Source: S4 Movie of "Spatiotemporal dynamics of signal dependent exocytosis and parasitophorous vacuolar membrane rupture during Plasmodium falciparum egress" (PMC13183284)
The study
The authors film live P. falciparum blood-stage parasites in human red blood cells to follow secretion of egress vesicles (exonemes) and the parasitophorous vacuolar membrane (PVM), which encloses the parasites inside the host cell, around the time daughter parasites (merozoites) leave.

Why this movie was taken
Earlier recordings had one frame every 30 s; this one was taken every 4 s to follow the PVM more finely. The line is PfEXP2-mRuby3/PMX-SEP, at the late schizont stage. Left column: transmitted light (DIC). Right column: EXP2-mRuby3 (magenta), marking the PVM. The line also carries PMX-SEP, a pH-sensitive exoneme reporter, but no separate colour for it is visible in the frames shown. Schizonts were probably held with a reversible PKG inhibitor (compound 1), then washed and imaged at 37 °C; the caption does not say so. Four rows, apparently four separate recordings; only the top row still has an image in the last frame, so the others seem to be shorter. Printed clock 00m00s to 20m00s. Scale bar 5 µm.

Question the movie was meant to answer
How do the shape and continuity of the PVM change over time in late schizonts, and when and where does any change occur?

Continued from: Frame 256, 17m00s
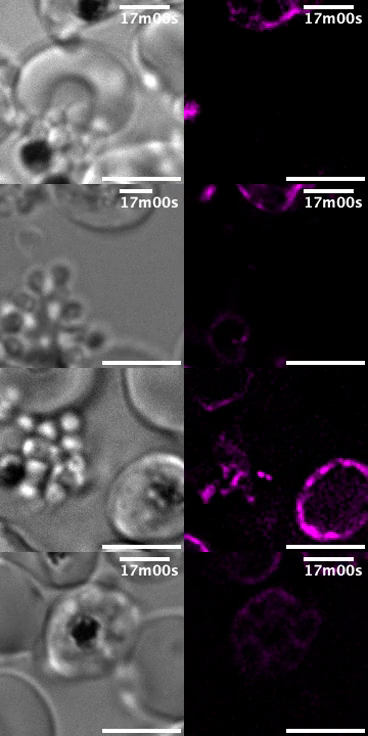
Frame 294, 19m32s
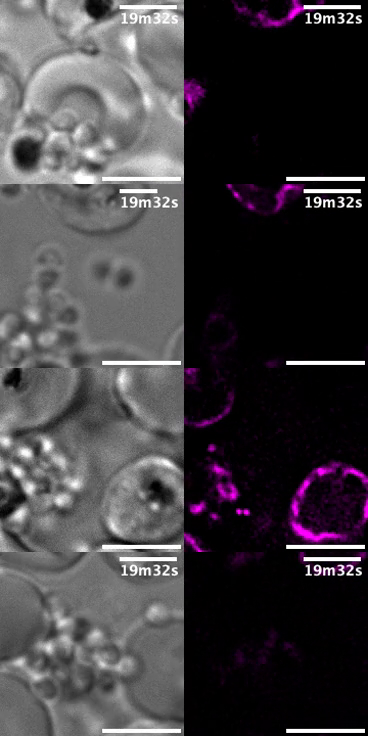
The bottom schizont's red cell now fails too, completing the sequence in all four. Its host keeps an angular outline to 17m08s, rounds up at 17m12s, and by 17m16s to 17m20s the outline is lost and distinct merozoites surround the haemozoin, a little over 8 min after PVM opening, close to the second and third schizonts. From 17m28s the merozoites loosen, and the haemozoin moves to the cluster's edge; soon some touch neighbouring red cells.

The EXP2 mesh vanishes within about 12 s as the outline is lost, while the merozoites remain. That fits PVM pieces or EXP2 dispersed between the merozoites, washed out with the host cytosol, rather than EXP2 inside them. A hooked strand, seen from 17m32s, shortens and breaks into faint specks by 19m08s, consistent with a torn sheet curling or fragmenting, or leaving focus.

A few merozoites leave the third cluster, one lying beside the neighbouring schizont at 18m16s, but most stay together. Its EXP2 debris ends as beads and a small ring, supporting vesiculation. The second vacuole's larger ring persists, dimmer. The top merozoites still crowd the cupped red cell without visible invasion.

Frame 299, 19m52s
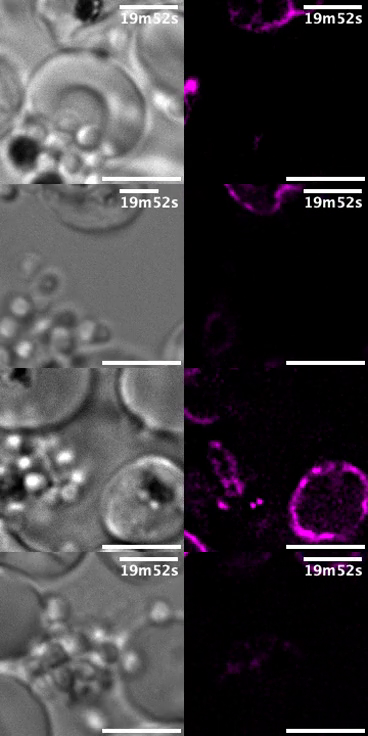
The egress programme is over in all four schizonts, and what remains looks passive: the merozoites jostle every few seconds but stay loosely clustered, probably held by weak adhesion or membrane remnants, since no barrier is seen around them. In the second recording, a pair of small bodies, probably free merozoites, drifts from open medium to the edge of the cluster within about 12 s. Currents or diffusion explain this without any active movement. The pair came into view only seconds before this interval, so it may have left the same cluster shortly before; its return shows that separation from a cluster need not be final.

The third vacuole's EXP2 debris shifts from beads and a small ring to a longer, ladder-like chain, so its final form is not fixed; flexible or turning remnants fit better than new breakdown over 20 s. The neighbouring schizont's PVM stays closed. The second vacuole's ring remains faint, and the bottom keeps only dim specks. The top merozoites still touch the cupped red cell, with no visible invasion.

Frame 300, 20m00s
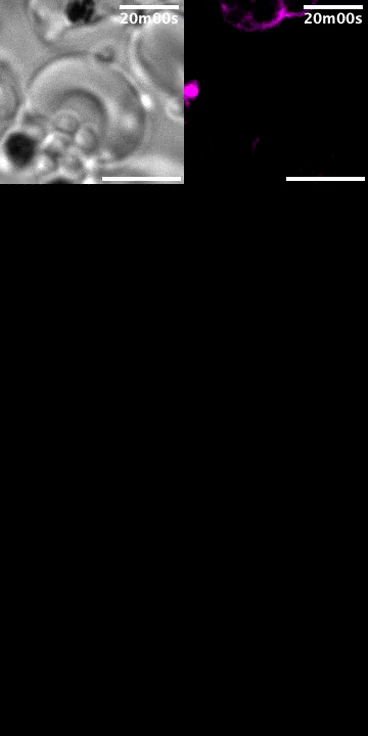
The top schizont's egress remains complete and nothing new happens in these 8 s; the other three recordings have ended. Its merozoites shift slightly but still crowd the cupped red cell beside the bare haemozoin, with no clear entry. Only a faint EXP2 speck of the old PVM remains nearby. A neighbouring infected cell still has a bright PVM with a thin extension, closed as far as it is in view, so EXP2 loss follows egress rather than time under illumination alone. Another EXP2 body goes from ragged to round, in keeping with the mobile blebs seen earlier.

Across the four schizonts, the PVM loses its folds over minutes while closed, most completely in the top and bottom vacuoles and least in the third, then opens at one main gap within a single 4 s step, its rim dimming abruptly. The remnant recedes, beads or fragments over minutes, and the red cell membrane fails about 5 to 8.5 min after the PVM. The protease steps behind this order are not visible here.

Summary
A late schizont holds its merozoites behind two barriers, the PVM and the red cell membrane, which open separately. Early on, all four PVMs were closed, scalloped and folded inward, and some carried mobile blebs. All four then lost folds over minutes while closed. The top PVM opened between 4m56s and 5m00s, the third between 6m04s and 6m08s, the second between 6m08s and 6m12s and the bottom one between 8m56s and 9m00s, each mainly at one gap and with an abrupt dimming of the remaining rim. The remnants then shortened, beaded or fragmented while merozoites stayed inside closed red cells. Host cells lost their outlines at about 10m12s (top), 14m04s (second), 14m32s (third) and 17m16s (bottom), about 5 to 8.5 minutes after PVM opening. Merozoites then separated at different rates, the top cluster bursting apart within about 10 s, and left haemozoin behind; no invasion was seen. From other work, PKG-triggered exoneme discharge and SUB1 start this sequence (PMC8167364), but neither was visible here.

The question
The movie largely answers this. Closed PVMs go from irregular to smoother and rounder, without consistent swelling, then open locally within one 4 s frame and recede over minutes. The share of its convex envelope that each outline fills rises from about 0.81 to 0.97 in the top vacuole, 0.89 to 0.96 in the second, 0.78 to 0.90 in the third and 0.93 to 0.98 in the bottom one; turning contributes but does not explain four steady trends. Other work also finds rounding-up without swelling, then a single breach with a rapid loss of fluorescence (PMC11731718). Cups and arcs remain at 5m44s and 12m16s. One optical section cannot locate the first tear, and without visible PMX-SEP, timing relative to exoneme discharge is unknown.

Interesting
1. The delay between barriers varied, from about 5 minutes (top) to about 8 (others). Red cell breach may depend on a separately timed step, such as SERA6 activity, which is needed for red cell rupture but not PVM rupture (PMC8167364). The delay is well supported, its cause is not, and four cells are few. Test: film many schizonts with a haemoglobin-leak reporter while graded SERA6 inhibition is applied.

2. Every PVM rim dimmed by roughly a fifth to a third in the very frame in which it opened. Bleaching and focus drift do not predict this timing. The membrane may spread thinner as it is released, or EXP2 may leave it. The drop is well supported, the cause is open. Test: compare EXP2 with a lipid dye in fast volumes through rupture, to separate membrane spreading from protein loss.

3. The third and bottom PVMs opened toward a host extension or corner, the third where its bright fold lay. Local strain or uneven support might set the rupture site. This is a guess from two cells. Test: 3D imaging of rupture sites in schizonts confined in shaped microwells.

